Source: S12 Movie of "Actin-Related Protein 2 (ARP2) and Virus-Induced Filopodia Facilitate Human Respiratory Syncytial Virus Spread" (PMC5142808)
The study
The authors knock down ARP2, part of the actin-nucleating ARP2/3 complex, in human lung epithelial A549 cells and test which steps of RSV infection depend on it. They also film live infected cells and compare RSV with two other respiratory viruses, HPIV3 and HMPV.

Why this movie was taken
It is the RSV part of the three-virus comparison; the caption mentions no siRNA treatment. A549 cells stably express LifeAct-TagRFP, which binds F-actin (red). They were infected with RSV carrying an added GFP gene (MOI 0.1), so green marks cells expressing viral genes, not single virus particles. Single panel, live confocal imaging, about one frame every 6 min. Filming began 24 h post-infection (stated range 24 to 48 h); the printed clock (h:min:s) starts at 0:00:00 and ends at 19:46:48. Scale bar 40 µm. The colour bar under "Time" is not explained.

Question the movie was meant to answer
How do the shape, surface and movement of infected cells compare with those of uninfected neighbours, and does the number of green cells change over time?

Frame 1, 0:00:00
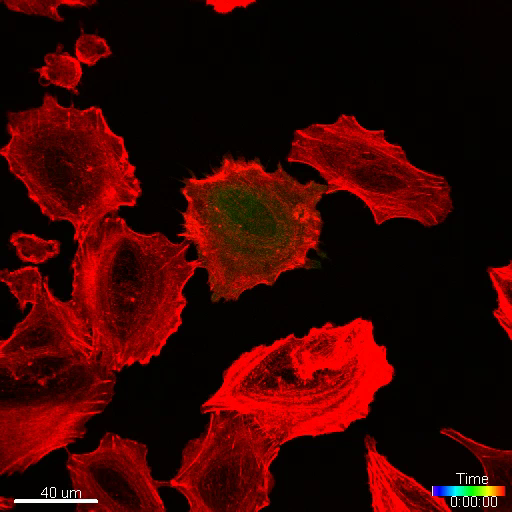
These A549 lung epithelial cells shape themselves and crawl with F-actin, reported here by LifeAct. Contractile stress fibres pull between adhesions, while protrusion draws on branched networks nucleated by ARP2/3 and on bundled filaments in filopodia. RSV replicates in the cytoplasm, where its own polymerase transcribes the added GFP gene, so GFP reports viral gene expression. The film asks whether that state changes a cell's shape, surface and movement, and whether infection reaches neighbours.

At 24 h post-infection, one cell is clearly expressing viral genes, and only weakly. Its GFP shows best over the nucleus, probably because free GFP is small enough to diffuse in and little F-actin signal masks it there; this does not place viral replication in the nucleus. The cell is still spread and attached, but fine filopodia-like spikes fringe one side, and its F-actin looks more granular, with fewer long stress fibres. Most GFP-negative neighbours have scalloped edges drawn between anchored corners and prominent stress fibres. One has far stronger LifeAct signal, which may reflect reporter level rather than more actin. With one infected cell, the difference could be ordinary variation, and GFP-negative cells may include early infections. Movement cannot be judged yet.

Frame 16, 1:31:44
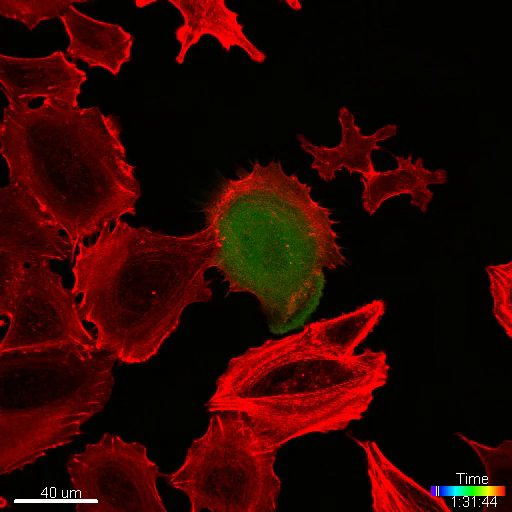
The infected cell is now expressing more viral genes and has begun to move. GFP brightens through both nucleus and cytoplasm, as expected when viral transcripts keep being translated. The cell repeatedly extends short-lived lobes from different sides, without one stable front, until a broad lobe pushes out on the side facing the brightly labelled neighbour; the body has shifted about 10 µm that way. Soluble GFP fills this thin lobe, while LifeAct concentrates in an arc behind it. Rapidly turning-over, probably ARP2/3-branched actin could drive it, though LifeAct cannot identify the nucleator. Spikes now fringe the opposite, trailing side, so some I called filopodia-like may be retraction fibres.

GFP-negative cells are active too: the neighbour ahead of that spiky margin shrank after about an hour and now appears as two small, many-armed cells, probably daughters respreading after division. The large spread neighbours barely translocate. GFP is still confined to one cell, so no spread is evident.

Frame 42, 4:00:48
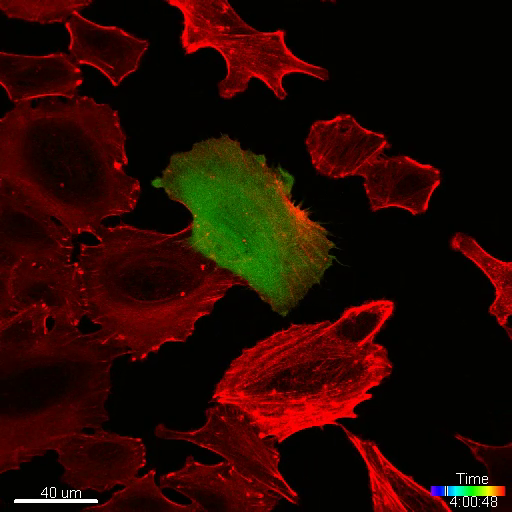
The infected cell keeps probing without committing to a direction. The lobe facing the bright neighbour withdrew within about 25 minutes, so that shift was not the start of directed migration. Thin, GFP-filled lobes then arose in turn on other sides, as if local actin assembly kept restarting without a lasting front. By four hours the cell is broader and elongated, and its body has recoiled some 15 µm away from the bright neighbour, undoing the earlier shift. Spikes up to about 10 µm long persist mainly on the side facing the paired cells; they could be filopodia or retraction fibres.

GFP has brightened further, so viral gene products are still accumulating. The adjoining neighbour stays GFP-negative despite lasting contact, but a new infection would probably need many hours to show.

GFP-negative cells remain dynamic. The presumed daughters have respread into polygons with stress fibres, cells below contracted and reappeared smaller and more numerous, probably after division, and one above advanced about 20 µm. Movement alone therefore does not distinguish infection; the restless lobes and spikes may.

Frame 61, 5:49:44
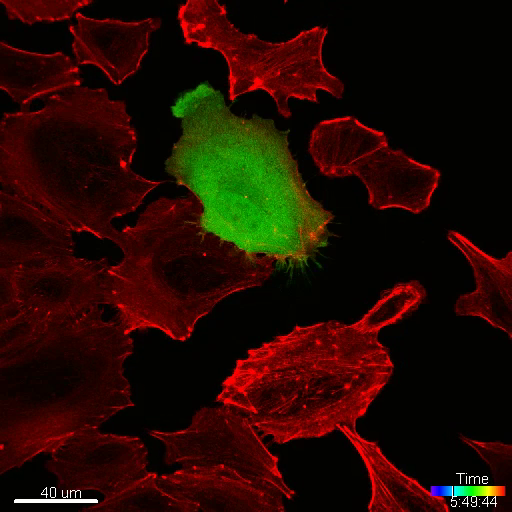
The infected cell has turned its probing into net travel, moving about 20 µm toward the many-armed neighbour above. Its protrusions now favour that side: thin, GFP-filled lobes formed at both corners, then between them, and finally as one broad lobe at the cell's tip. Branched actin probably renews these sheets, though their LifeAct signal is weak beside the GFP. The opposite end narrowed slowly, then pulled in and blunted within the last 20 minutes or so, as if its adhesions had let go. It left a fan of spikes up to about 10 µm long. Their position, and a fine thread that ran to the bright neighbour as the gap opened, favour retraction fibres, though filopodia among them remain possible.

GFP has brightened further but still marks only this cell. The bright neighbour lost its thick marginal actin bundles, and the small piece at its edge, which has carried its own actin border since the first minutes, lengthened into a narrow arm; it may be a lobe or a small separate cell. Remodelling is therefore not exclusive to infection, but the GFP-negative neighbours travelled less over this interval.

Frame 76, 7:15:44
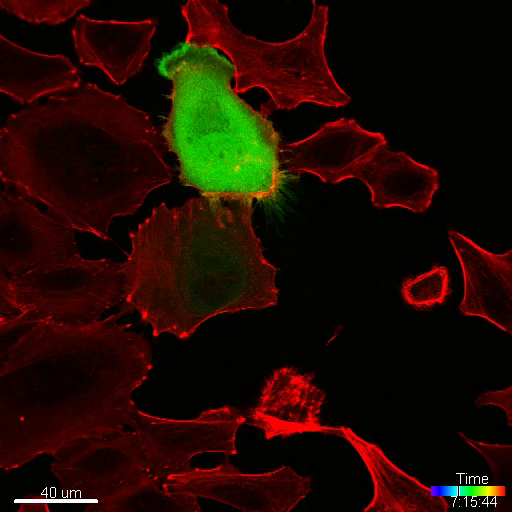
The infected cell has polarised into sustained migration. It advances about 20 µm alongside the many-armed neighbour behind a GFP-filled lamella that repeatedly narrows and rebroadens, probably rebuilt by branched actin. Its rear follows by a little more, so the cell shortens. LifeAct concentrates along this trailing edge, suggesting actomyosin contraction, and long fibres splay behind it as it withdraws, strengthening the retraction-fibre reading for many of the spikes.

The neighbour it had overlapped now shows faint GFP throughout its cytoplasm, brightest around a nucleus that is still darker. GFP was absent six minutes earlier. So sudden a start, just as the partner dims slightly, suggests that GFP is entering through a new opening between the two cells; viral expression within the neighbour would be expected to build up more slowly. It still has stress fibres and scalloped edges, so it has not yet taken on the lobed, spiky form.

The small actin-bordered piece thinned its link to the bright neighbour and separated as an actin-ringed body, either a small cell or a cytoplasmic fragment. The bright neighbour then collapsed from fully spread to a small patch within six minutes. Detachment or cell death fits this speed better than mitotic rounding, but neither is established.

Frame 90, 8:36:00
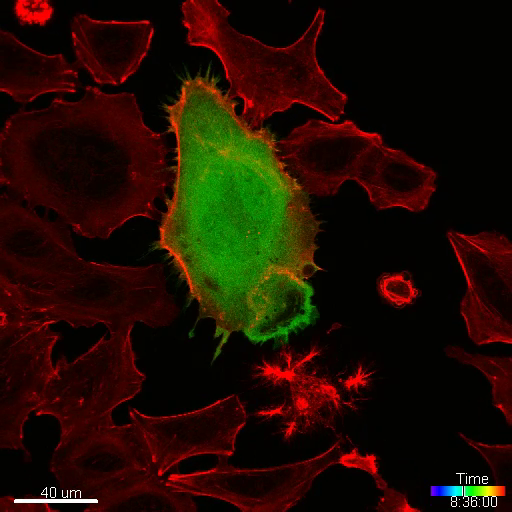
The infected cell has fused with the neighbour below it, forming one RSV syncytium. Within about 12 minutes the neighbour's GFP rose from nothing to nearly match its partner's while the partner's fell by almost half, with little change in the total, as expected when cytoplasm mixes; new viral expression could not equalise them so fast. The boundary between them then vanished, and the pair rounded into one body within an hour. RSV F protein at the infected cell's surface probably drove this, and the viral machinery presumably passed across too.

The syncytium lost the upper lamella, leaving a spiky margin, and now sends short-lived lobes, some on thin stalks, from its lower end, culminating in one broad ruffle. The acquired half thus takes on the restless, spiky form, losing its stress fibres. Small GFP-excluding vacuoles have appeared there.

The actin-ringed body, about 10 µm or more clear of the syncytium, is just beginning to show GFP, about twice the background seen over equally actin-rich cells. The bright cell's remnant spread again briefly, then put out actin-rich arms while its centre thinned; one arm now stands apart, which suggests breakdown rather than recovery. The large lower-left cell shrank and was replaced by smaller cells, probably after division.

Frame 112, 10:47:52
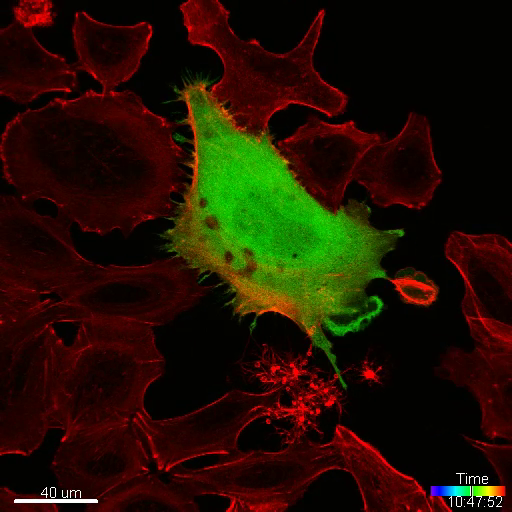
The syncytium keeps building and discarding protrusions, but has turned toward the open space on its right. The lower ruffle moved outward within about six minutes, leaving a cluster of GFP-excluding vacuoles in its place, probably macropinosomes closed from the ruffle, though smaller vacuoles were already present and infection-induced vacuolation is possible. The ruffle then narrowed into a stalk about 40 µm long that shot toward the star-shaped cell and thinned into a persistent, knob-ended tether. A ruffle-tipped arm reached right and withdrew within roughly 20 minutes. Only then did the body follow, its nuclear region shifting about 15 µm, mostly late, while LifeAct concentrated along the spiky lower-left margin, as expected of a contracting rear.

The actin-ringed body is now clearly GFP-positive throughout, including the small blebs around its ring. Its GFP climbed smoothly about fivefold, and had nearly tripled before any protrusion came close to it, near 10:00. That favours viral expression of its own over fusion; RSV transcription is cytoplasmic, so even a fragment might sustain it. Autofluorescence of a dying cell is less likely but possible. A fine thread from the syncytium now touches it. The remains of the bright cell next to it stay GFP-negative, hinting that the two were separate cells.

The star has crumbled into beads, rings and fibres without a clear body; it looks like a dying cell or its remnants.

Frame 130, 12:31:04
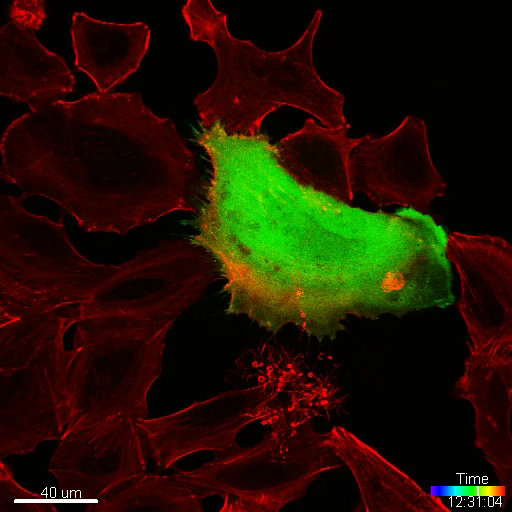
The syncytium has repolarised toward the right, rear first. Its upper end withdrew about 20 µm, mostly within roughly 20 minutes, while LifeAct stayed concentrated along the spiky left and lower-left margins, consistent with actomyosin contraction. Several ruffles and a long lower-right stalk then failed before a broad, ruffle-edged lamella spread in the last 20 minutes or so and reached the right-hand neighbour, probably powered by branched actin.

That lamella swept over the actin-ringed body, which now lies within the syncytium's outline as a compact LifeAct-rich mass. Engulfment and simple overriding look alike in this view. Until then the body had stood apart with its ring intact and blebbing, while its GFP roughly doubled again without the abrupt jump that marked the earlier cell fusion. Its own viral expression therefore remains the simpler reading, though a slow leak through the thread that touched it is possible. The vacuoles have become fewer and smaller, as expected of maturing macropinosomes.

The upper neighbour touching the syncytium has begun to show very faint GFP across its whole outline since about 11:30, roughly three times background, while its partner in equal view has none. Most GFP-negative cells reshaped their edges with little travel, and the crumbled star has not recovered, supporting death.

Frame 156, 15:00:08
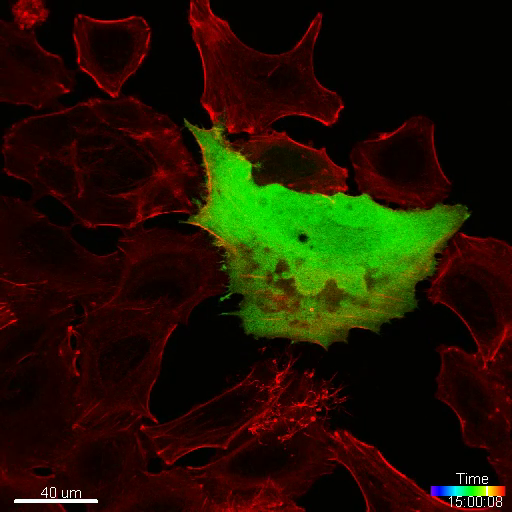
The syncytium has given up its rightward front and settled into a spread, anchored shape. The lamella that reached the right-hand neighbour lost its ruffle within about 20 minutes, and later small ruffles and finger-like lobes arose at scattered sites without lasting. The nuclear region barely moved. LifeAct dispersed from the lower-left margin, while the left edge bowed between pointed corners and thin fibres crossed the lower lamella, suggesting tension against adhesions rather than a contracting rear.

The overrun actin-ringed body briefly turned spiky, dimmed into a mesh, then vanished between about 13:45 and 14:08. Digestion, fusion or disintegration beneath the syncytium could each explain this. Rounded GFP-excluding vacuoles grew, so my view that they were simply maturing away was premature; the later irregular patches may be vacuoles or merely very thin cytoplasm.

The neighbour directly above parted from its right-hand partner, and its faint GFP has more than doubled, filling nucleus and cytoplasm alike. The rise is smooth, with no jump of the kind seen at fusion, so early viral expression of its own is likely, though a narrow fusion pore could also feed it. The large left neighbour built stronger internal actin bundles but barely travelled.

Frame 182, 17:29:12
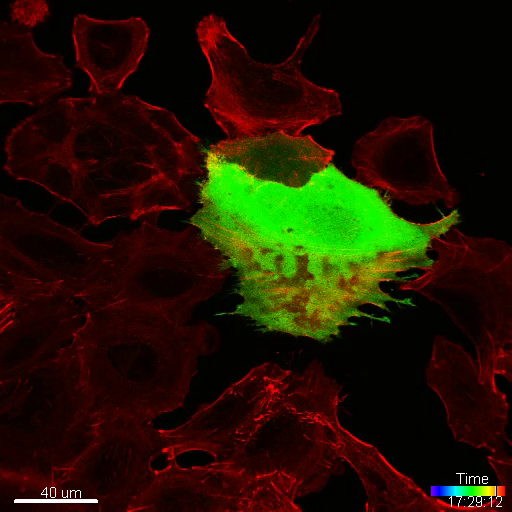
The neighbour directly above has now clearly joined in viral gene expression: its GFP brightens smoothly through nucleus and cytoplasm, about threefold over these 2.5 hours, while its border with the syncytium stays sharp. The rise also accelerates. A pore of fixed size would feed it at a roughly steady rate, and the fusion at about 7:20 equalised within 12 minutes, so its own viral transcription is favoured, although a slowly widening leak remains possible. Long contact makes local transmission plausible, but delayed infection by inoculum virus would look the same. It lacks the spiky fringe so far, though LifeAct-rich patches move along its free edge.

The syncytium is contracting around its nuclear region, which becomes brighter and probably thicker. Its upper-left arm withdrew roughly 15 µm, and the newly GFP-positive neighbour widened into that space. The lower margins pulled in between adhesions, leaving branched projections, probably retraction fibres, while actin bundles cross the lamella. The irregular GFP-poor patches keep reshaping there, favouring very thin cytoplasm over vacuoles; one true-looking vacuole near the nucleus enlarged and shrank.

GFP-negative cells at lower left advanced into open space, and the dead star's remnants dwindled.

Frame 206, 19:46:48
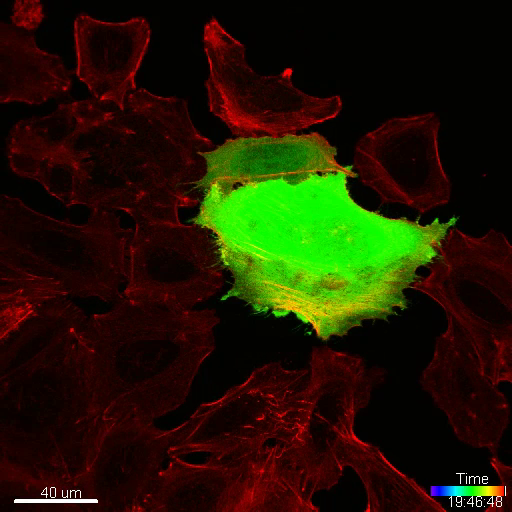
The neighbour above keeps building up viral gene products while remaining separate from the syncytium. Its GFP more than doubles again over this interval, strongest around the nucleus, and by about 19:00 an actin cable lines its lower margin. Small gaps then open along their border, and its GFP stays far below the syncytium's, strengthening the case for its own infection over an open fusion pore. Its corners are now drawn out and finely spiked, though it barely travels.

The syncytium stays anchored and rearranges its tension. Its GFP-poor patches largely fill in, supporting thin cytoplasm that thickens as the lamella contracts. Long lower projections retract, strong actin bundles gather along the lower-left edge, and small lobes appear there late.

The GFP-negative cell above that pair abruptly withdrew its thin arm to a knob within the last six minutes, and the large left neighbour lost internal bundles. Overall, infection coincided with restless lobes, spikes and episodic travel. GFP-positive bodies end at two after starting at one; in between, one neighbour was absorbed by fusion and the small actin-ringed body gained GFP before it was overrun. So few cells cannot establish cause.

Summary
RSV replicates in the A549 cytoplasm, so GFP reports accumulating viral gene products while LifeAct shows the actin that shapes and moves the cell. One spread cell is weakly GFP-positive at 0:00. As GFP rises, it extends and withdraws thin lobes on changing sides (1:31–4:00), then travels toward the neighbours above (5:49–7:15), its rear narrowing and leaving spikes, probably mostly retraction fibres. Branched actin probably drives the lobes, but LifeAct cannot identify ARP2/3.

From 7:15 it fuses with the neighbour below. GFP appears there suddenly, equalises within about 12 minutes with little change in total, and their border disappears, as expected if viral F protein opened a pore. The syncytium ruffles, forms vacuoles (8:36–10:47), turns rightward (12:31), then settles into an anchored shape (15:00) and contracts around its nuclear region. Two other bodies gain GFP gradually, favouring their own viral expression: a small actin-ringed body from about 8:30, before anything touched it, later overrun and lost by 14:08; and the neighbour above from about 11:30, behind an intact border. Meanwhile GFP-negative cells apparently divide, reshape and fill space, and one breaks up.

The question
Partly. Compared with most neighbours, the infected cell is spikier and more lobed, and it travels in bursts (5:49:44, 8:36:00, 15:00:08). Neighbours mostly keep smooth, scalloped edges and stress fibres, though some advance or remodel strongly; mock-infected, siControl-treated cells in the study's companion movie look similar to these neighbours. The difference is not fixed: the syncytium later forms strong actin bundles and barely travels, and the last cell to turn GFP-positive stays nearly in place (19:46:48).

GFP-positive bodies go from one to two at the end. Three original cells become involved, or four if the ringed body was a separate small cell. Fusion did spread viral products to one neighbour, but for the other two the movie does not separate spread from late inoculum infection. One main infected lineage, with no earlier baseline and no ARP2 manipulation, cannot establish infection or ARP2 as the cause.

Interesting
1. The infected cell fused with one neighbour while others stayed separate despite long contact. Fusion may need local membrane or cortical conditions beyond contact. I am confident of fusion from the abrupt sharing of GFP, although nuclei were not labelled, but not of selectivity. Nuclear labels, dye-transfer imaging and an F-blocking antibody or fusion inhibitor would test this.

2. The fused half lost its stress fibres and became spiky and restless within about an hour (8:36:00), so diffusible or membrane-borne factors might transfer the actin state. F is a candidate, since F expressed alone is reported to induce filopodia (review, PMC8781601). Confidence is low, since fusion itself changes tension. Fusing cells with F alone, then comparing infected fusions under Rho or ARP2/3 inhibition, would separate these.

3. A cluster of GFP-excluding vacuoles appeared within about six minutes where a ruffle had stood (just after 8:36:00), suggesting macropinocytosis in an already infected cell. It could bring in fluid, or virus again, as RSV entry uses macropinocytosis in other work (PMC3623752). Confidence is moderate; infection-induced vacuolation remains possible. Fluorescent dextran uptake, with and without EIPA, would test it.

